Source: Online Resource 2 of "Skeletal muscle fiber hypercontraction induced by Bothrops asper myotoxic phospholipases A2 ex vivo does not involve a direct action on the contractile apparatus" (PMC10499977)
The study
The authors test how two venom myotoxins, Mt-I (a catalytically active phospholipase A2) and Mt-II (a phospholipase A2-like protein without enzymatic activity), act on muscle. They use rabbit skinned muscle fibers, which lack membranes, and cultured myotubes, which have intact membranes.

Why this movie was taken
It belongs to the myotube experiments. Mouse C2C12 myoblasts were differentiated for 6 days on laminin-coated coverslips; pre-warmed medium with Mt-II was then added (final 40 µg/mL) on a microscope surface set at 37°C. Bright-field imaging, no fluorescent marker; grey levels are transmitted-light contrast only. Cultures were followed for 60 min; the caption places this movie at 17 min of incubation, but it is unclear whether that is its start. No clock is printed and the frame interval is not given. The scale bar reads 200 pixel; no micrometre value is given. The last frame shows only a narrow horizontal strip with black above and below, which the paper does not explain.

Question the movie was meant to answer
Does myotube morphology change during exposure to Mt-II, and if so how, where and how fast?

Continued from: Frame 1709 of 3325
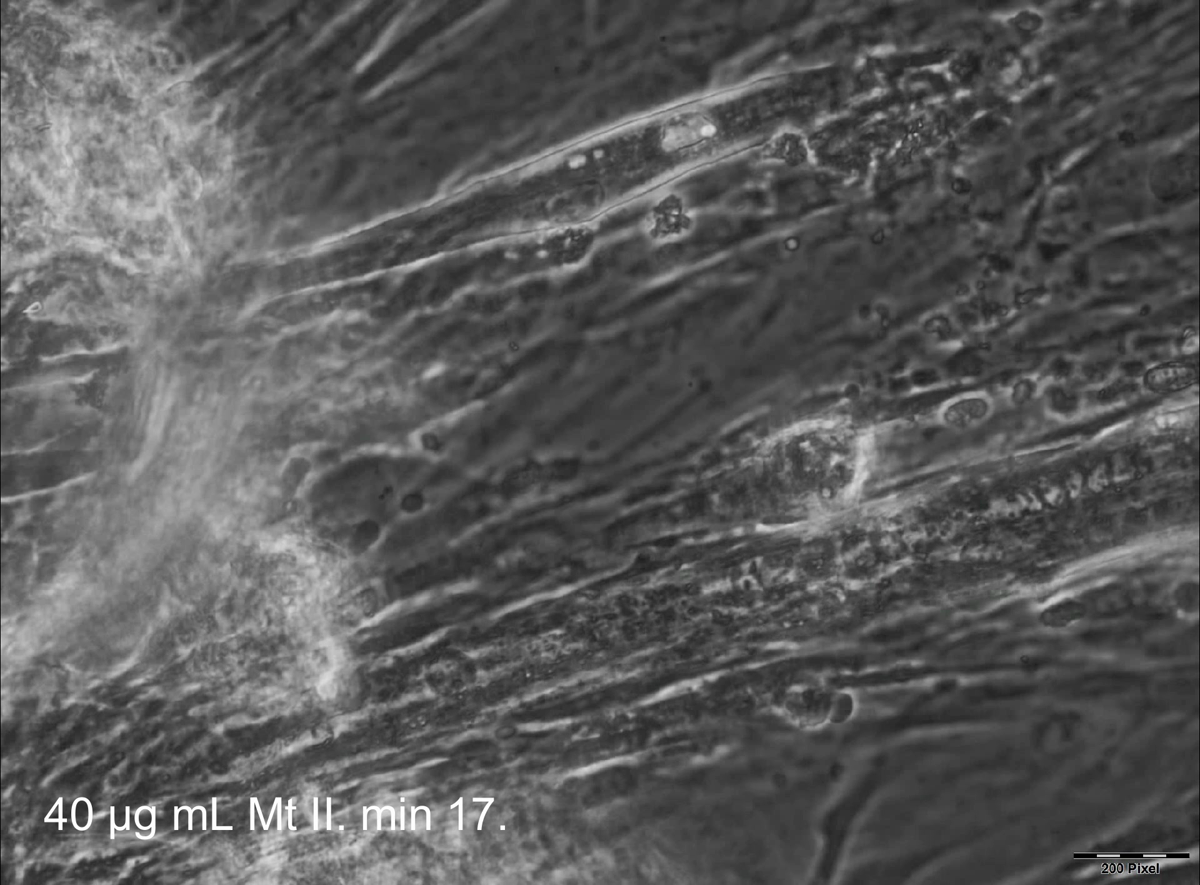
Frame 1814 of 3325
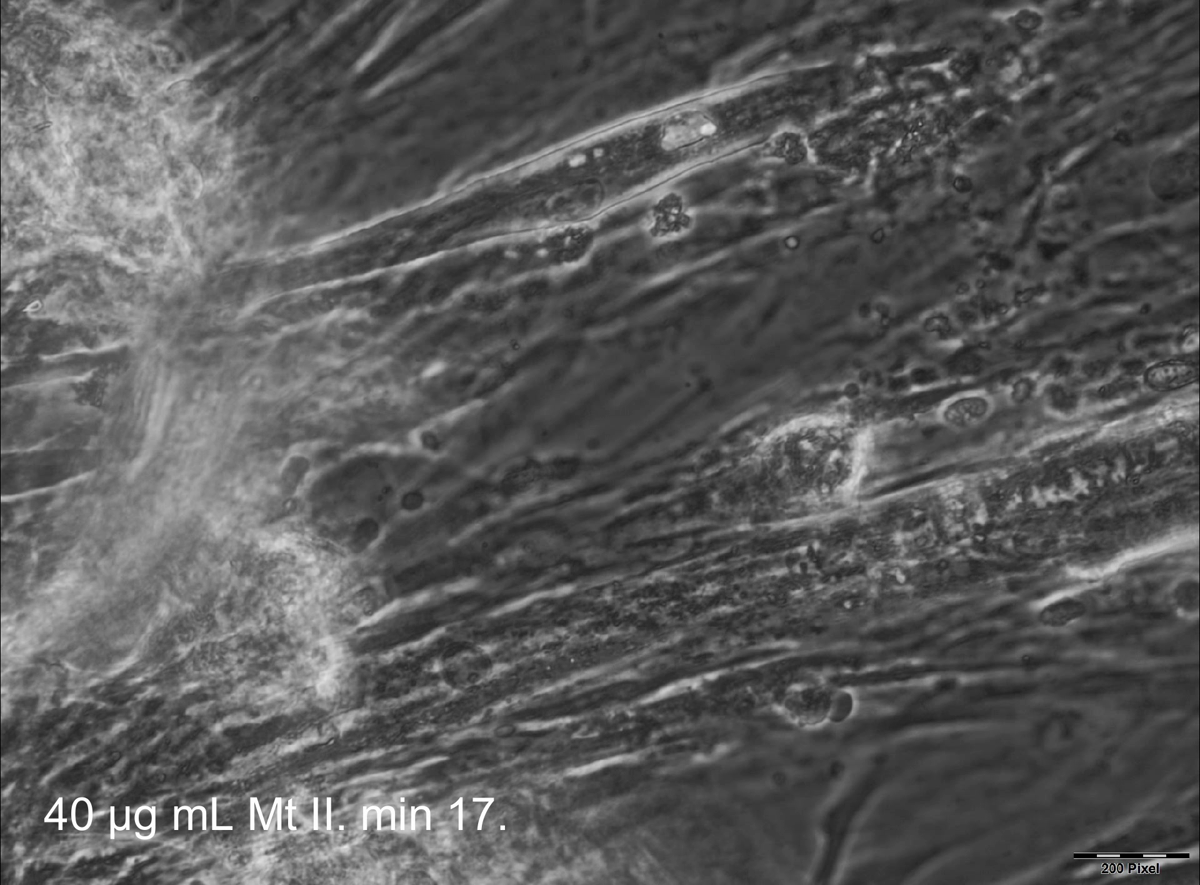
An elongated myotube away from the dense clumps is now shortening internally: its granular contents slide steadily along its axis, away from the clumps. Below the fixed, bright-rimmed cell, a granular patch travels roughly half a scale bar and condenses into bands lying across the myotube. Granules closer to the clumps follow a little more slowly, leaving a smoother, more fibrous stretch behind. The row of vesicles ahead moves too, but only a third to a half as far, so the material between is compacting rather than the whole cell drifting. The clumps, compact paired cells and upper elongated cells hold still.

Probably calcium-activated myofilaments are pulling contents toward a still-anchored part of the cell, with the crossbands as early hypercontraction zones. Release of a tense myotube from laminin could look the same, and granules could be carried by cytoplasmic flow, although the smooth fall in movement along the axis fits a strained, connected material better than flow. The bright edge on the myotube's lower side sharpens and begins to draw back in the same direction near the end, which may mark lifting from the substrate. The apparent rest in my last note therefore applied only to that first clump; remodelling is staggered between myotubes, and no blebs or bursting are visible here.

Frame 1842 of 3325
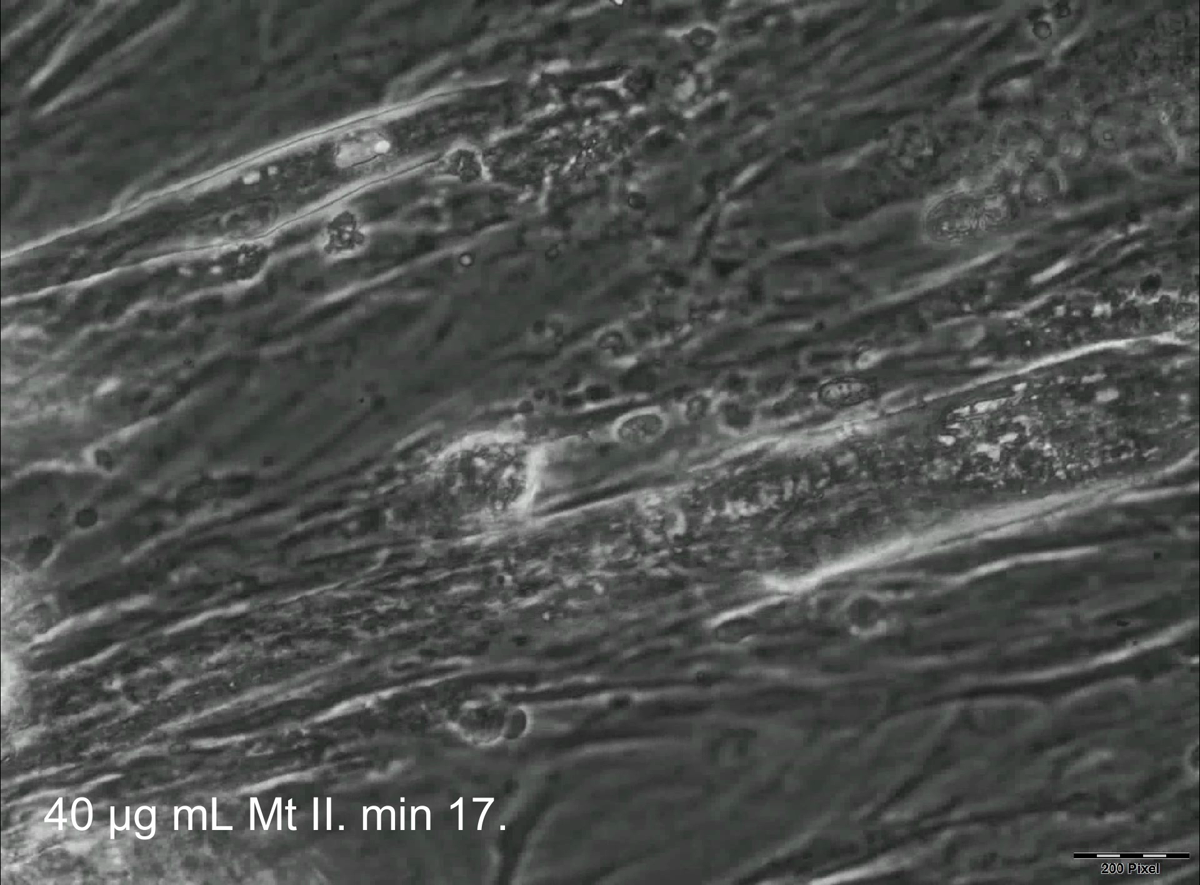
The myotube goes on shortening, although most of what moves here is the view sliding farther along it. Measured against the bright-rimmed cell and the paired cells, the crossbanded granules and the blunt end of the bright lower edge still advance about a fifth of a scale bar along the axis, and the vesicles ahead somewhat less. That is at least the earlier pace, so the pull has not paused. The dense clumps have mostly left the field because of the view change, not because they retracted.

The newly exposed stretch is the part toward which the granules are sliding. There the myotube is still extended and broader, with a dense cluster of bright granules between two long, smooth edges. This segment may be an anchored or stiffer region against which contractile material gathers, but the cluster could equally have been there before the sliding, perhaps as ordinary organelles or vacuoles. The bright lower edge runs far along this segment, so it may partly mark a thick, rounded cell side; but its blunt end is being drawn along with the granules, so this side of the tube is probably losing its grip on the laminin there.

A group of hazy round profiles farther off probably lies above the focal plane, as loose cells or blebs. Nothing is seen bursting.

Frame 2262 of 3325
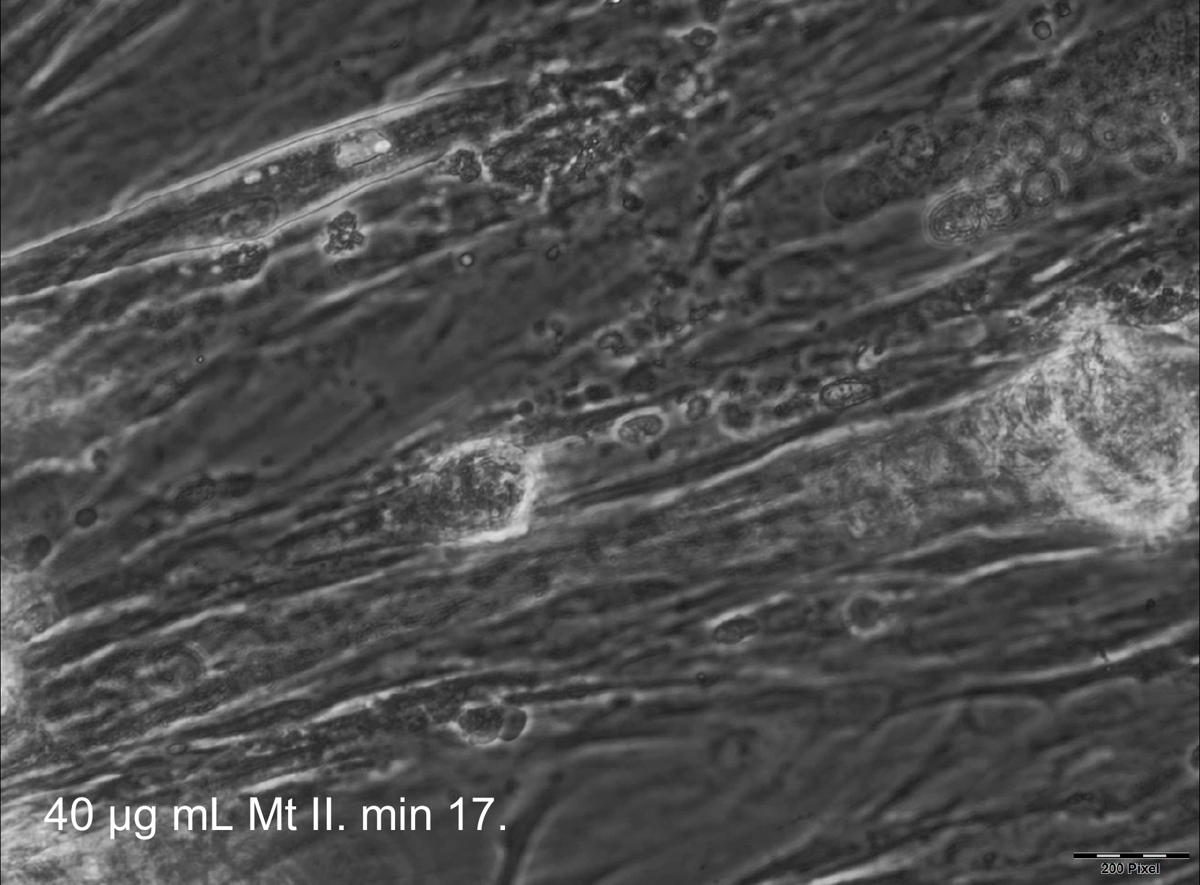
The broad myotube segment is now collapsing lengthwise into a dense clump, and the contraction spreads along it rather than striking everywhere at once. A thickened shoulder forms at the end nearest the crossbanded granules and travels along the axis at a nearly steady pace for about three scale bars. The bright granule cluster ahead stays almost in place until the front reaches it, then disappears into the clump.

Calcium-activated myofilaments, after Mt-II permeabilisation, probably drive this, with calcium entry or mechanical pull recruiting each stretch in turn; peeling of a pre-tensed tube from laminin could spread similarly. The side edges draw in to sharp corners, as if adhesions yield progressively, while fine strands and hazy material stay behind. The clump becomes bright and coarse, probably as thickness increases, and its upper side bulges over the vesicle-rich neighbour.

This segment was therefore not a lasting anchor. Most neighbouring cells hold their shape, although the bright-rimmed cell beside the lane rounds up a little as the crossbanded material is drawn out from next to it. No membrane rupture is visible.

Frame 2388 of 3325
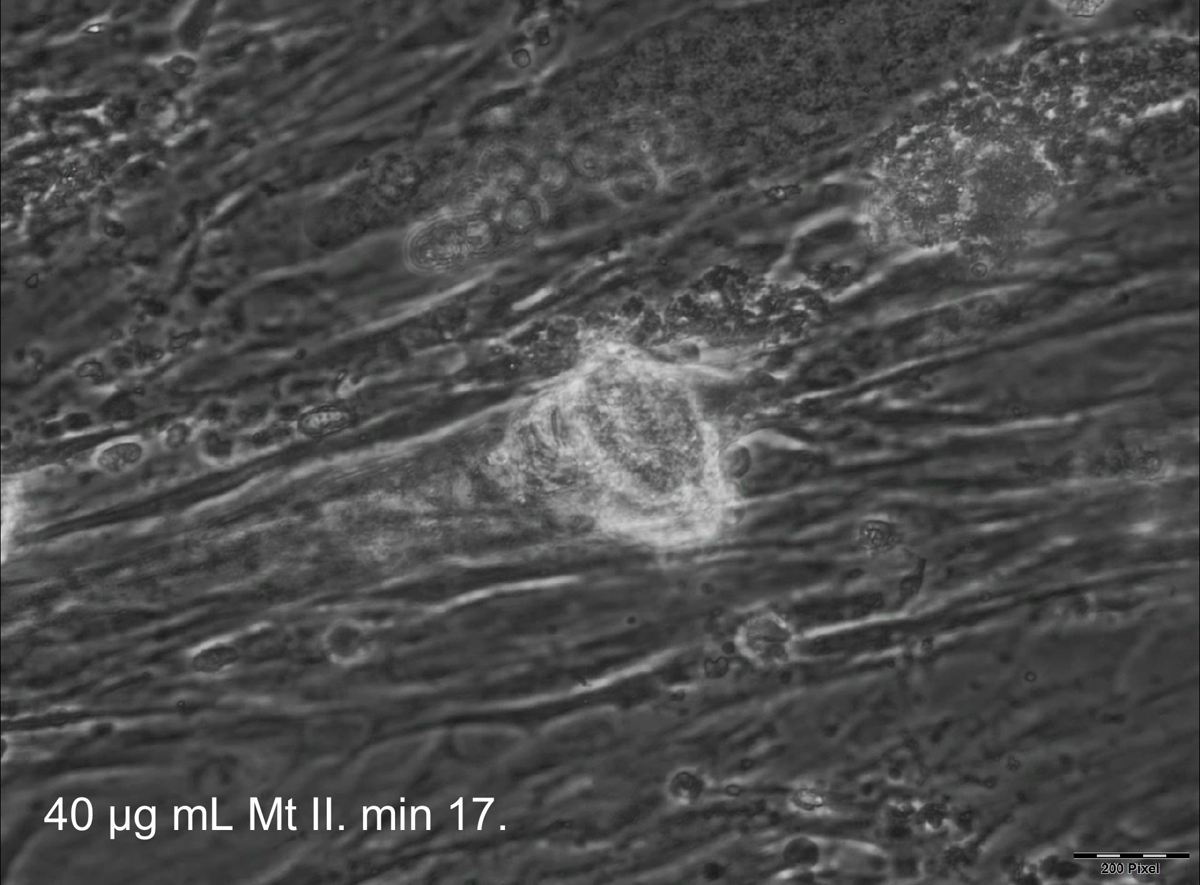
The contracting front is running down: the clump still creeps along the myotube's axis but advances only about 0.4 of a scale bar relative to its neighbours, starting near its earlier pace and ending much slower. Most of its apparent displacement is the view moving along the culture in two steps, because the paired cells and ring-shaped cell shift with it. Between those steps, the leading edge closes on a small oval profile ahead.

The whole clump is now visible: a compact, coarse mass with a bright rim, curved folds across its rear and hazy strands trailing behind. This probably reflects a shortened, thickened myotube wrinkling slack membrane and thin material as it gathers. Ahead lie mostly thin, extended cells, so the front may be near the tube's end or firmer anchorage; exhausted ATP or maximal myofilament shortening could also slow it.

Beside the vesicle-rich neighbour, another granular, rounded mass comes into view. It resembles a contraction clump, but its formation was not seen. No bursting is visible.

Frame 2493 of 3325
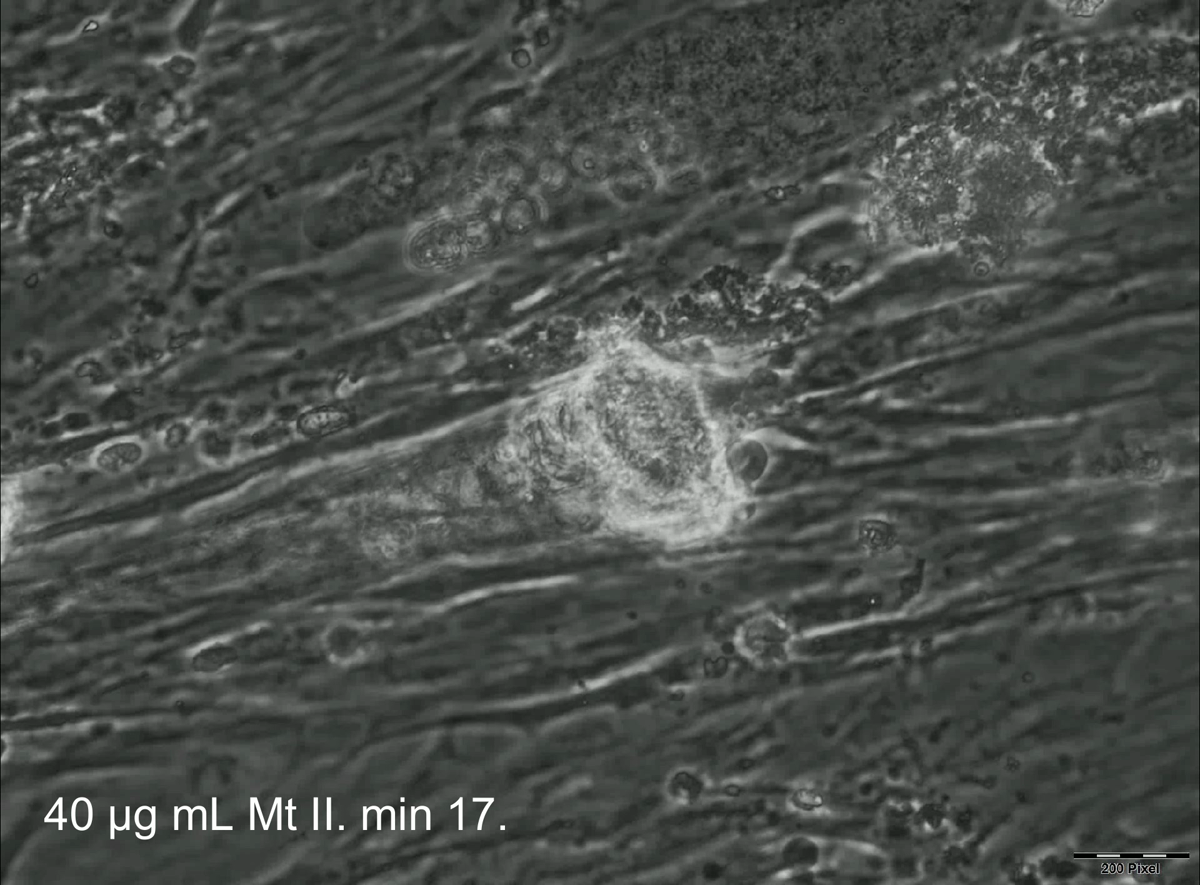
The contracted myotube has almost stalled: its leading edge advances only about a tenth of a scale bar, while the oval, ring-shaped and vesicle-rich neighbours stay put. Shortening is therefore close to its limit, probably because overlapping myofilaments cannot slide much farther, ATP is running out, or the remaining laminin adhesions balance the pull. The clump also keeps its compact shape without springing back, which fits a sustained contracture or rigor-like state better than a twitch, although a detached, collapsed tube would also stay short.

The small oval cell ahead now abuts the clump's front, looks rounder and sits slightly farther along, so it is probably being pressed. A swelling of the clump's own membrane or a small focus change could also explain its clearer outline. Folds and hazy strands persist behind the clump, probably slack membrane and residual attachments. The granular mass beyond the vesicle-rich cell does not visibly contract, and no rupture is seen.

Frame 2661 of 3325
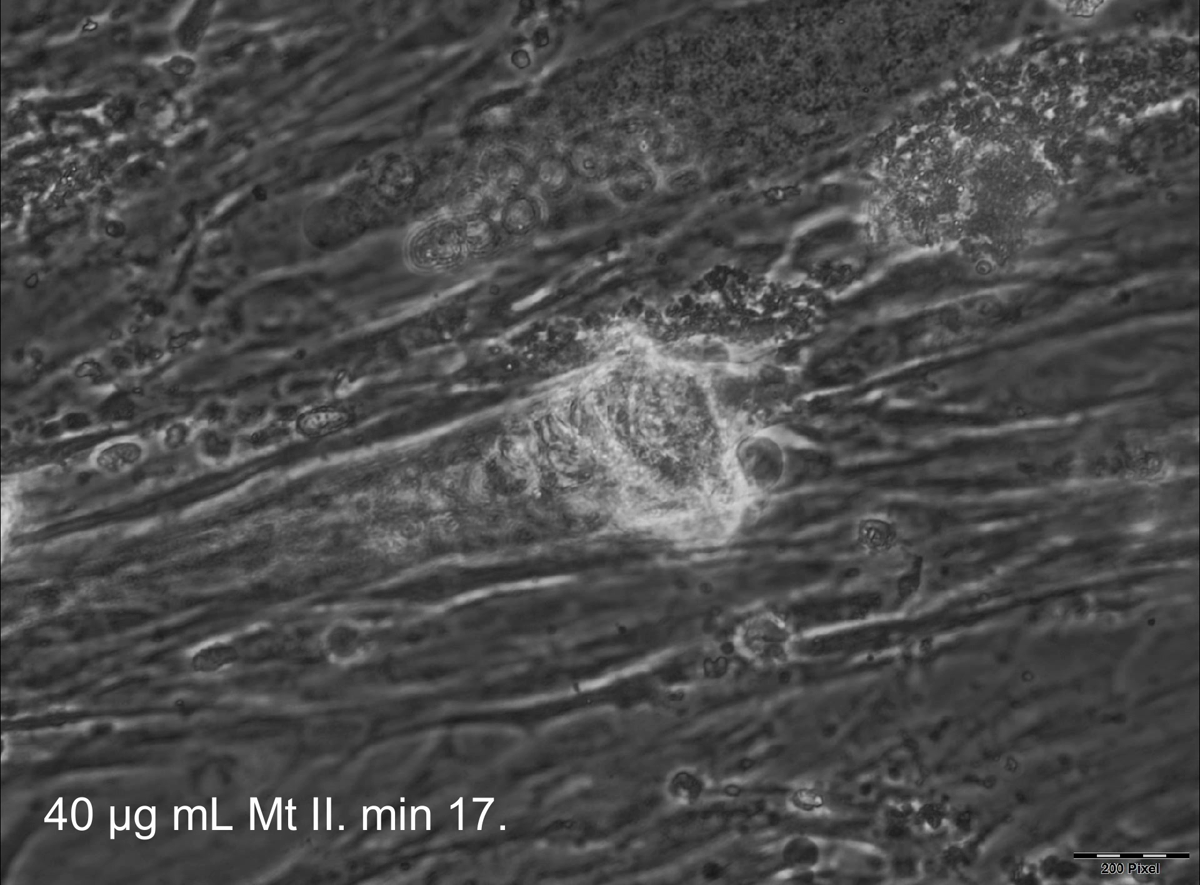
The contracted myotube has essentially stopped shortening, and the main change is now probably at its membrane. The clump's front barely advances and the neighbouring cells hold still, but the smooth round profile touching that front enlarges gradually and becomes a nearly complete circle. A second, smaller smooth swelling becomes clearer at the front's upper corner, beside the vesicle-rich neighbour.

Growth at two places along a nearly stationary edge favours blebs, so my earlier picture of a separate oval cell being pressed now looks less likely, although a swelling cell remains possible. Calcium overload probably weakens the links between membrane and cortex, while contraction pressure or water entering through a leaky membrane inflates the gaps.

At the rear, the folds and rounded outlines become more distinct and spread slightly backward, perhaps as slack membrane loosens or vesicles form; a focus shift could contribute. The clump does not re-extend, consistent with sustained contracture, and neither swelling visibly bursts.

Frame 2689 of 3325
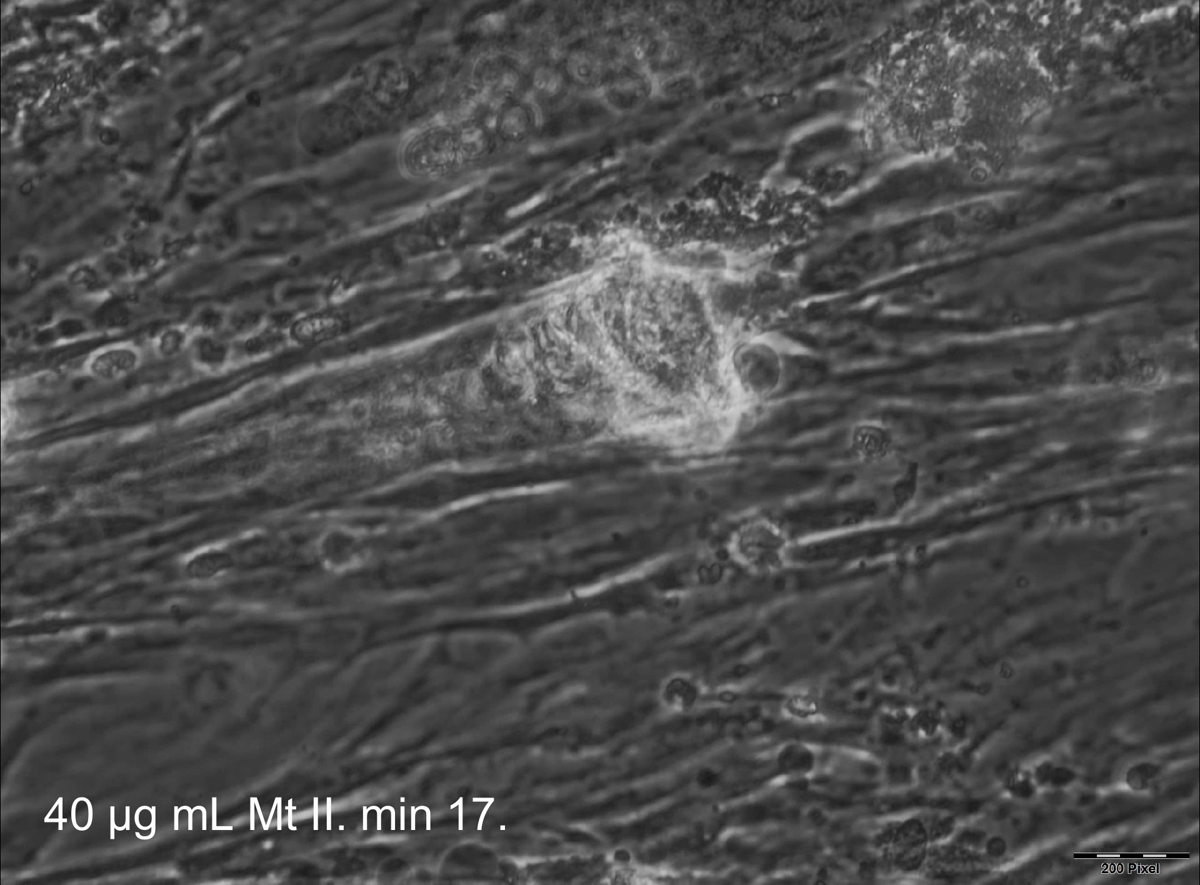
The contracted myotube holds its shortened state here. The clump, the smooth swelling at its front and the neighbouring cells all shift by the same amount as the view moves across the culture, keeping their spacing. The lack of recoil again fits a sustained contracture or a collapsed, detached tube. The front swelling stays attached at about the same size, so any bleb has neither burst nor retracted, though this interval is too short to show that inflation has ended.

The folds and rounded outlines behind the clump, and the smaller swelling at its upper corner, look less distinct, as do the hazy round profiles farther off, so focus probably changed a little. That weakens my earlier suggestion that the rear membrane was loosening and that a second bleb was growing.

The newly exposed area holds mostly extended cells with scattered compact, rounded ones, probably poorly attached or dying. Their rounding was not seen, so it cannot be assigned to Mt-II.

